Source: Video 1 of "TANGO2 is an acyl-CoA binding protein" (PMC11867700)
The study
Mutations in the TANGO2 gene cause metabolic crises, heart muscle disease and muscle breakdown in patients, and reports disagree on where the protein sits in the cell and what it does. The authors express fluorescently tagged TANGO2 in cultured human cells, image it live, and combine this with biochemistry.

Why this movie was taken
It is part of the basic description of where the full-length, most common form of the protein is found. Live HepG2 cells (a human liver cancer line) were cotransfected with wild-type TANGO2 isoform 1 fused to mScarlet (red) and Tom20.GFP (green), a GFP-tagged Tom20 transmembrane domain that marks the outer mitochondrial membrane. Hoechst-33342 (blue) marks DNA. No drug or starvation treatment is mentioned. Single merged panel, confocal time-lapse at 37°C, 5% CO2. Frame interval, total duration and scale are not stated; no clock or scale bar is printed. The file has 87 frames, only about 21 distinct, so many are repeats.

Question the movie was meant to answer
Where is the TANGO2 signal relative to the outer mitochondrial membrane marker, and how does this arrangement behave over time?

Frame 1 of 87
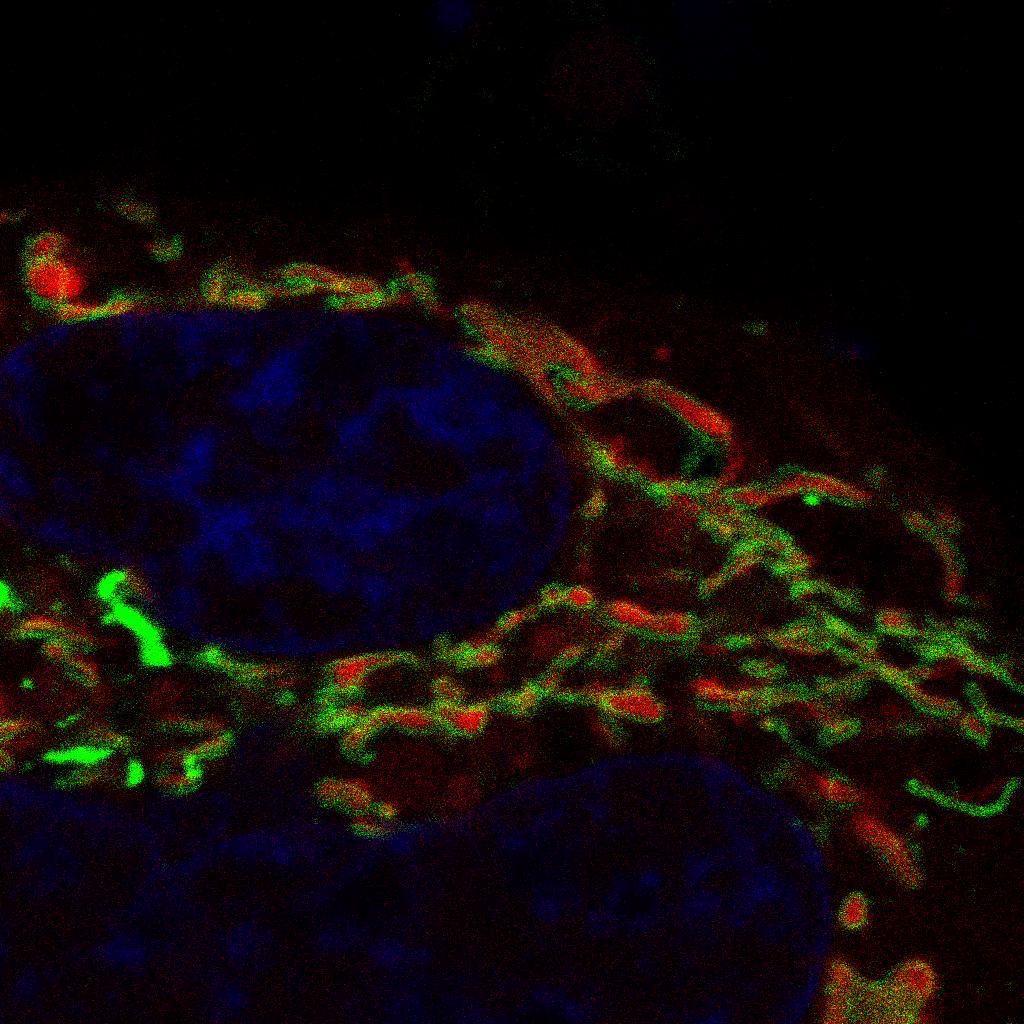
HepG2 cells, like other hepatocytes, maintain a mitochondrial network that moves, fuses and divides while it oxidises fuel. Each mitochondrion has an outer membrane, a narrow intermembrane space and an inner membrane around the matrix. Tom20.GFP is anchored in the outer membrane by its transmembrane segment, so it outlines the organelle. Almost all mitochondrial proteins are made in the cytosol and must be imported or docked on the surface, and the movie asks which applies to TANGO2-mScarlet.

The network is a mix of tubules and short pieces packed around interphase nuclei and in the cytoplasm between them. In many of the rounder or thicker mitochondria TANGO2 fills the core and Tom20 forms a rim, clearest in the small oval profile beside the lower nucleus. That favours a pool inside the outer membrane, probably in the matrix, though light microscopy cannot separate matrix from inner membrane. In thin tubules the two signals blend, as expected near the resolution limit. They also overlap across two broad bodies, one against the flank of the upper nucleus and one beside the lower nucleus, perhaps flattened mitochondria with their outer membrane seen face-on.

TANGO2 is uneven: some swollen segments are rich in it, while a thin curved thread and several intense Tom20 clumps near the upper nucleus show little. Those clumps may be over-expressed marker. A faint TANGO2 haze reaches the cell margin, where there are few mitochondria, and enters the nuclei more weakly, so part of it is probably unimported protein; brighter blurred patches among the tubules could be out-of-focus light.

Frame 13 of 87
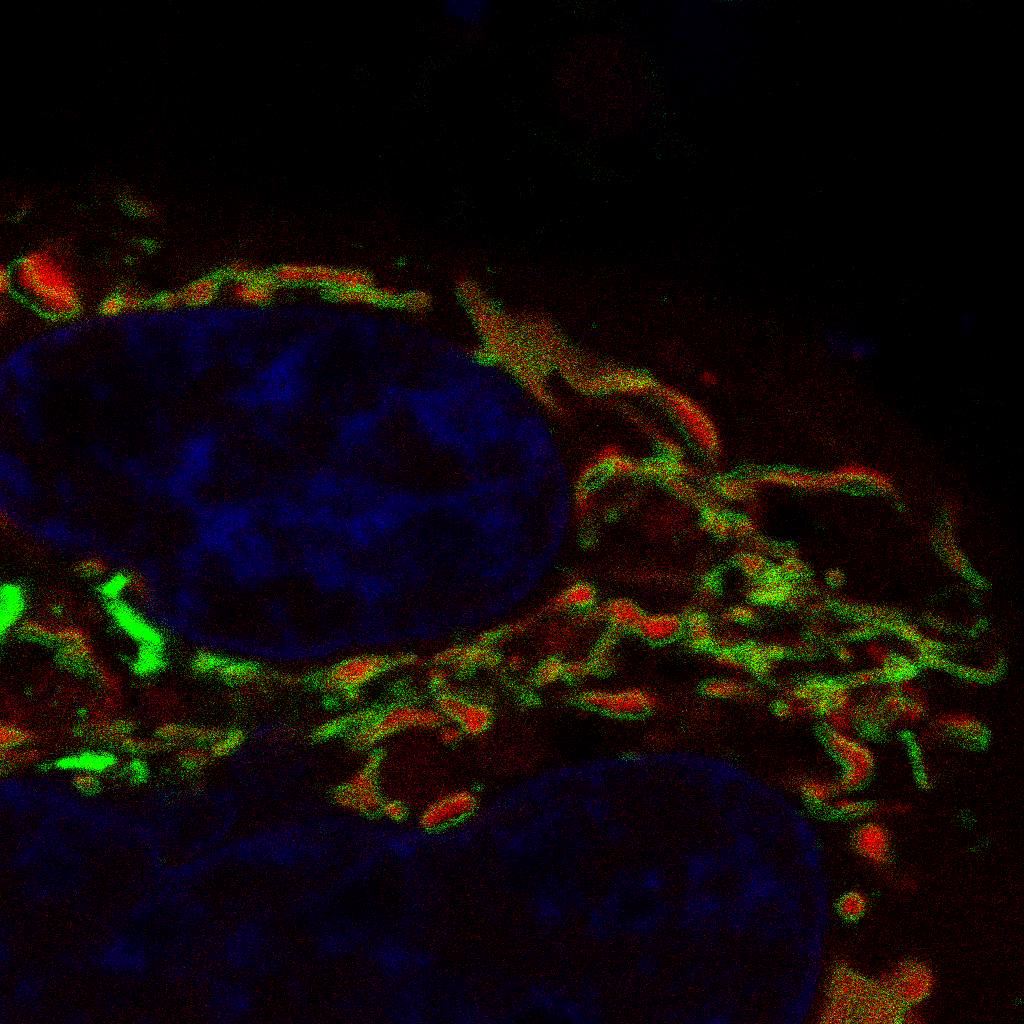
The mitochondria rearrange extensively while the nuclei hold still, so this is organelle movement within the cytoplasm rather than drift of the cell. TANGO2 travels with them. In the mesh beside the upper nucleus, tubules bend into a loop that then collapses into a tight cluster, probably through motor-driven pulling along microtubules. Fusion or fission may contribute, but crossing tubules and movement through the focal plane prevent a firm call.

Through these changes TANGO2 stays in the core, with Tom20 around it, as in the oval mitochondrion now lying against the lower nucleus. That strengthens the case for an internal pool. In the swollen mitochondrion beyond the upper nucleus, TANGO2 sits to one side of its rim; movement between channel scans could cause that.

The TANGO2-poor curved thread is gone, but a straight thread equally poor in TANGO2 lies nearby, possibly the same one reoriented. The intense Tom20 clumps barely move and gain no TANGO2, consistent with accumulated marker.

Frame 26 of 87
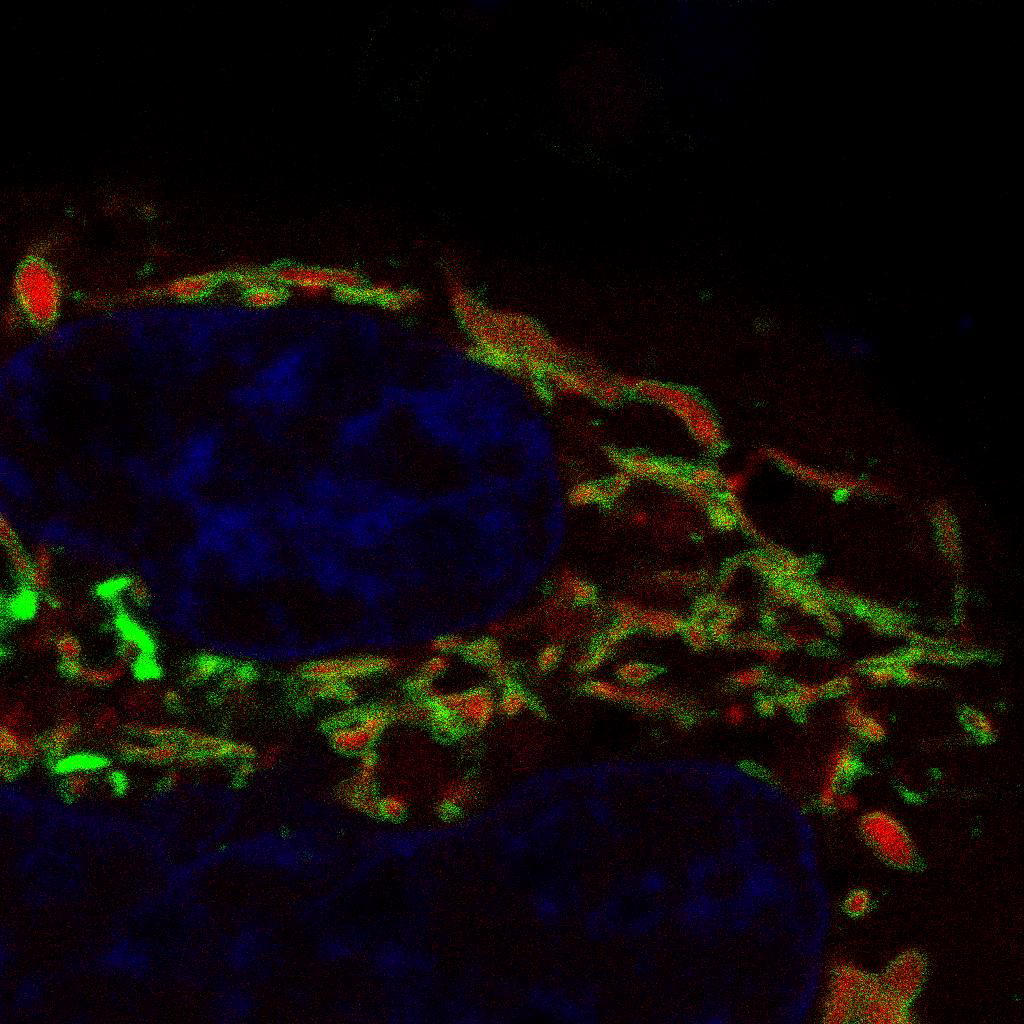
The network stays mobile, and the tight cluster beside the upper nucleus opens into long, roughly parallel tubules pointing toward the cell edge. That is probably motor-driven stretching along microtubules, and it suggests the clustering was a passing arrangement rather than lasting collapse.

TANGO2 keeps to the mitochondrial interior. In the swollen mitochondrion beyond the upper nucleus, it now sits centrally within a Tom20 rim, so the earlier offset was probably caused by movement between channel scans. The mitochondrion beside the lower nucleus turns from round to elongated, by reorienting or changing shape, and keeps its TANGO2-rich core.

One outlying tubule now shows a TANGO2 thread with almost no Tom20 except a spot near its far end. Both markers ran along it until just before, so a shift between scans is likelier than TANGO2 leaving mitochondria. The oval profile against the lower nucleus is no longer recognisable; it may have left the focal plane.

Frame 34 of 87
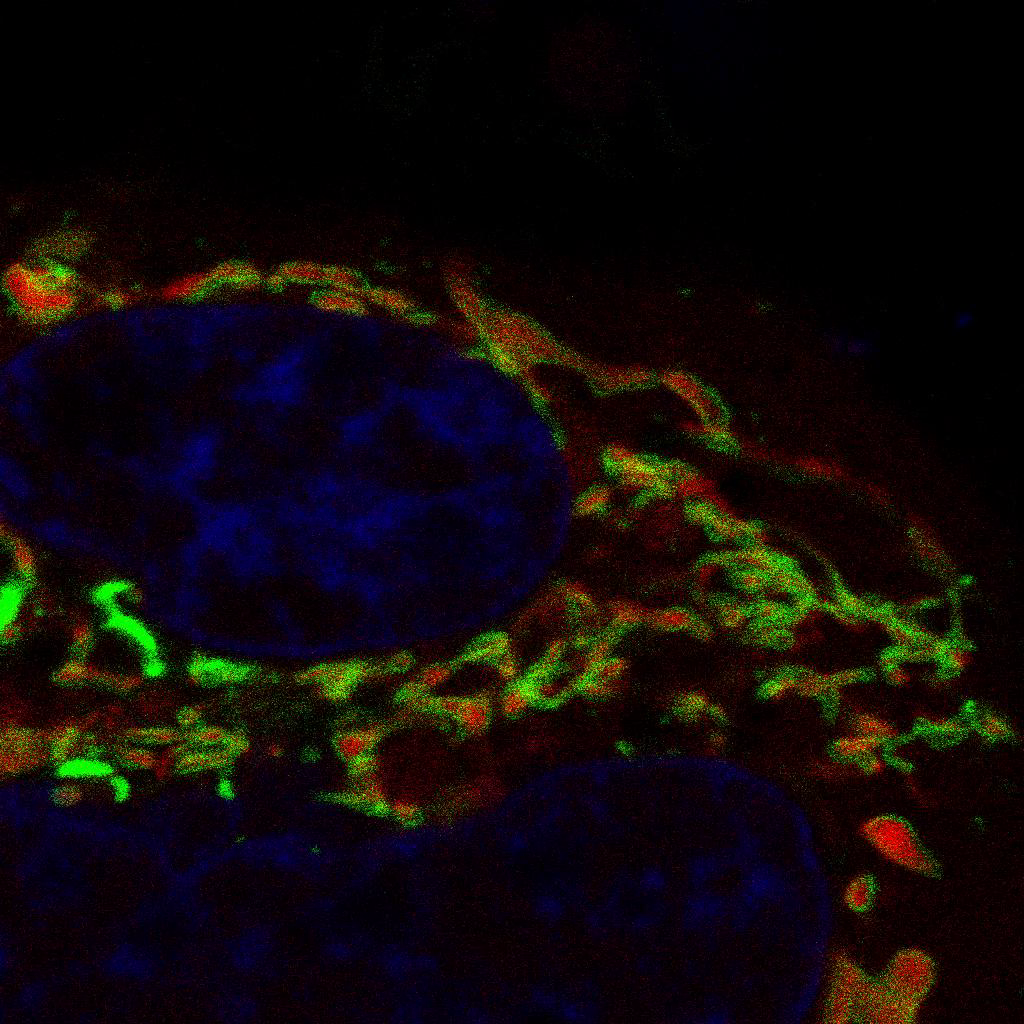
The network swings back toward a compact state: the tubules that had stretched toward the cell edge stay bundled at first, then their middle part coils into a tangled patch while their outer ends stay spread. Such partial, reversible change suggests local pulling and slackening along microtubules, though what drives it is a guess.

The outlying tubule helps settle the earlier doubt. Tom20 runs along it again midway, then TANGO2 dominates once more as it forms a dim arc toward the cell edge. A signal that comes and goes favours scan timing or a thin tubule grazing the focal plane over TANGO2 escaping.

The swollen mitochondrion beyond the upper nucleus loses its oval outline, and Tom20 now cuts across its upper part. It may be folding, or a neighbour may be pressing against it or overlapping it; fusion is not shown. By contrast, the two mitochondria beside the lower nucleus barely move and keep TANGO2 cores within Tom20 rims.

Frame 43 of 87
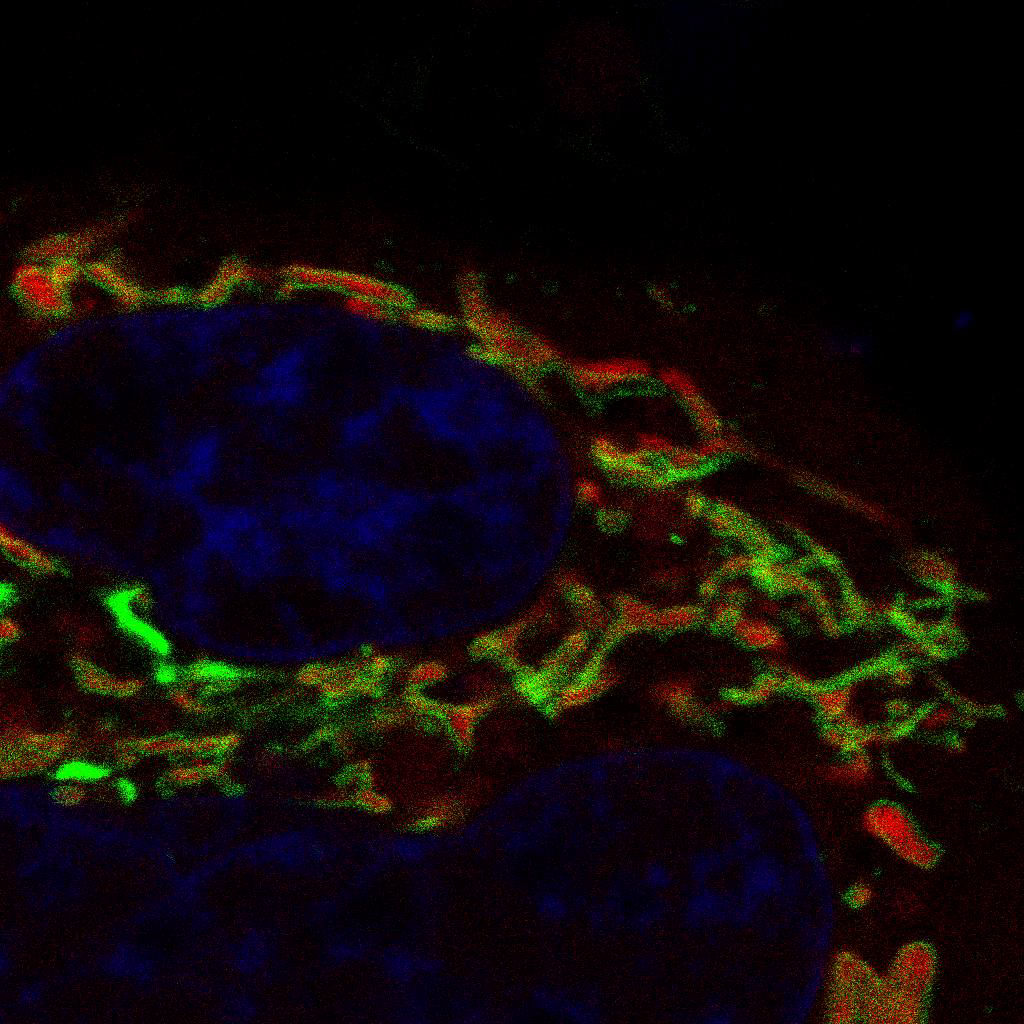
The coiled part of the network loosens again: first it opens into rings, then into separate tubules, so this coiling was also temporary. Nearer the lower nucleus, short pieces come to form a branched line reaching the outer tubules. Fusion could do this, but alignment or tubules entering focus would look the same, and no mixing of contents is shown.

The broad body against the flank of the upper nucleus narrows by about a fifth. Tom20 fades from its middle as TANGO2 brightens there, so a profile in which the markers overlapped now shows a TANGO2-rich core. A flattened mitochondrion rounding up, or turning edge-on to the focal plane, would explain this without any movement of TANGO2 between compartments.

TANGO2 stays with the mitochondria elsewhere too. A compact TANGO2-rich profile appears where the coil opened, perhaps a tubule seen end-on or a swollen segment. In the loop beside the upper nucleus and the band below it, TANGO2 now lies along one side of Tom20, offset in the same direction in both. Because the loop was better aligned earlier, local movement between channel scans is likelier than TANGO2 redistributing. The elongated mitochondrion by the lower nucleus keeps its TANGO2 core inside the rim; its small neighbour loses signal, probably by leaving focus.

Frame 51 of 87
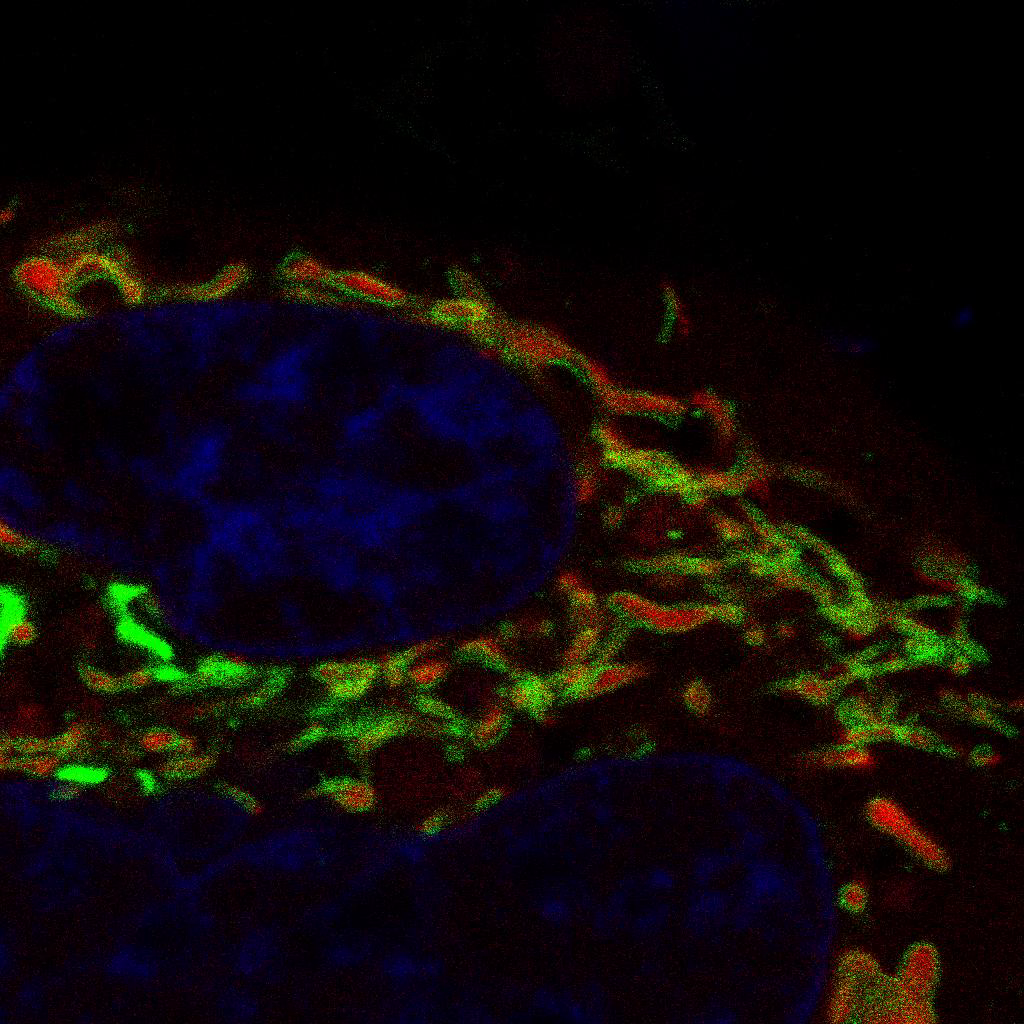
The mitochondria of the outer network separate from those nearer the nuclei as the tubules are pulled and reshuffled. The branched line near the lower nucleus loses its inner reach and its branches scatter into short pieces, so it may have been alignment rather than a stable fused tubule. Fission is possible, but no clean cut is visible.

One tubule between the nuclei thickens into a spindle, with TANGO2 concentrated in its wide middle, Tom20 along its edges and little TANGO2 at its thin tips. This fits a soluble protein filling the available internal volume, though it does not prove it. The compact TANGO2-rich profile beside it fades, by moving out of focus or merging.

In the loop by the upper nucleus, the markers overlap better along the lower band, supporting a scan-timing offset. By the lower nucleus, the small mitochondrion regains a TANGO2 core within a Tom20 ring, consistent with refocusing, while its elongated neighbour narrows without losing its core.

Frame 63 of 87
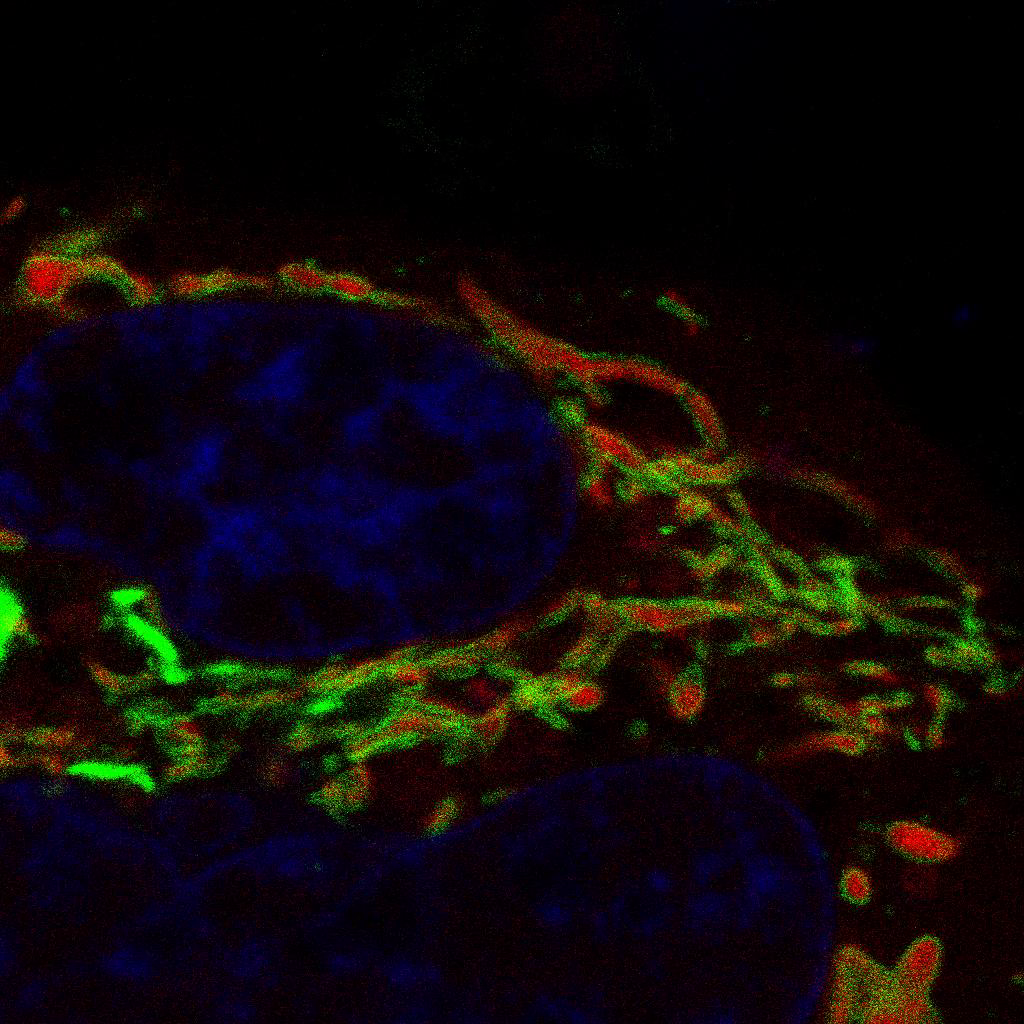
The network now lengthens in some places and breaks up in others. Between the nuclei, the spindle-shaped tubule draws out, slowly at first and then clearly, into a long line reaching the outer tubules. Motor-driven pulling probably stretches it, but whether it fuses with them or only touches or overlaps is unclear. TANGO2 stays concentrated in its wide part. The outer branches nearer the lower nucleus first look connected, then separate into short pieces that stay apart; fission is plausible, though tilting out of focus could look the same.

Below the spindle, a small mitochondrion becomes flask-shaped: TANGO2 fills the bulb inside a Tom20 rim, while the narrow neck shows mostly Tom20. This again fits an internal protein following the available volume. By the lower nucleus, the elongated mitochondrion turns and looks shorter but keeps its core.

One intense Tom20 clump lengthens, apparently joining a nearby spot, so these clumps are less static than I suggested; they still gain no obvious TANGO2.

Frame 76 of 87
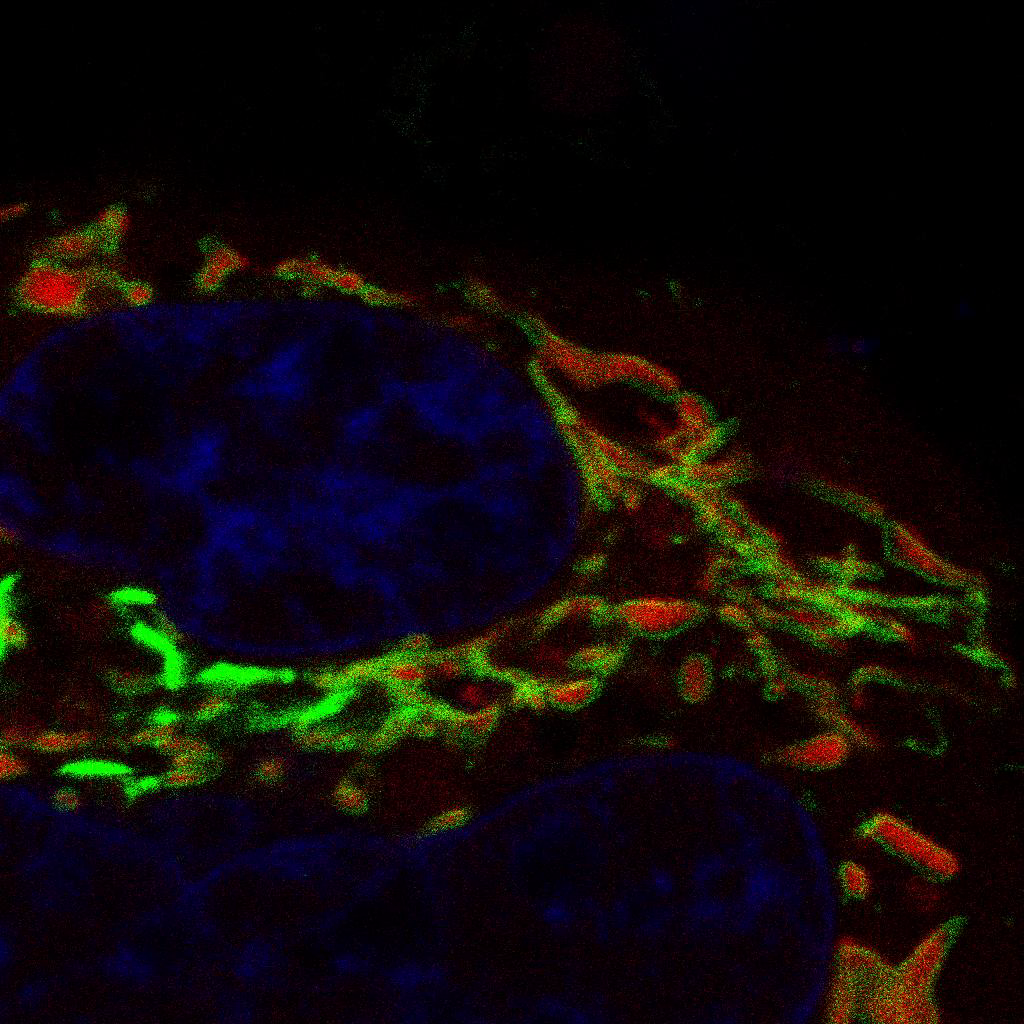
The mitochondria between the nuclei shift from drawn-out to more compact shapes. The spindle-shaped tubule shortens into a lemon shape and, late on, loses its visible link to the outer tubules. That link may have been contact only, or the tubule may have divided there; no cut is resolved. TANGO2 stays concentrated in its wide body, within a Tom20 rim. The flask-shaped mitochondrion loses its neck early, becoming an oval with TANGO2 inside.

Beside the upper nucleus, the loop's outer arm narrows at one point, then buckles inward, probably as local tension changes. TANGO2 looks interrupted at the constriction, as an internal protein would. Near the lower nucleus, short pieces line up again, and the tip of this line comes to rest against a long, thin mitochondrion that thickens to nearly twice its earlier width. Midway, Tom20 closes into a complete ring around that mitochondrion's TANGO2 core, so it is more likely a separate organelle touching the line than the line's swollen end.

Below the upper nucleus, new intense Tom20 segments appear beside the older clumps, raising the area of intense marker by about half, through marker accumulation or entry into focus. TANGO2 in them is barely above the cytoplasmic level. They may therefore be abnormal membranes rather than normally filled mitochondria. The oldest bent clump now shows a clear gap between its head and its shaft.

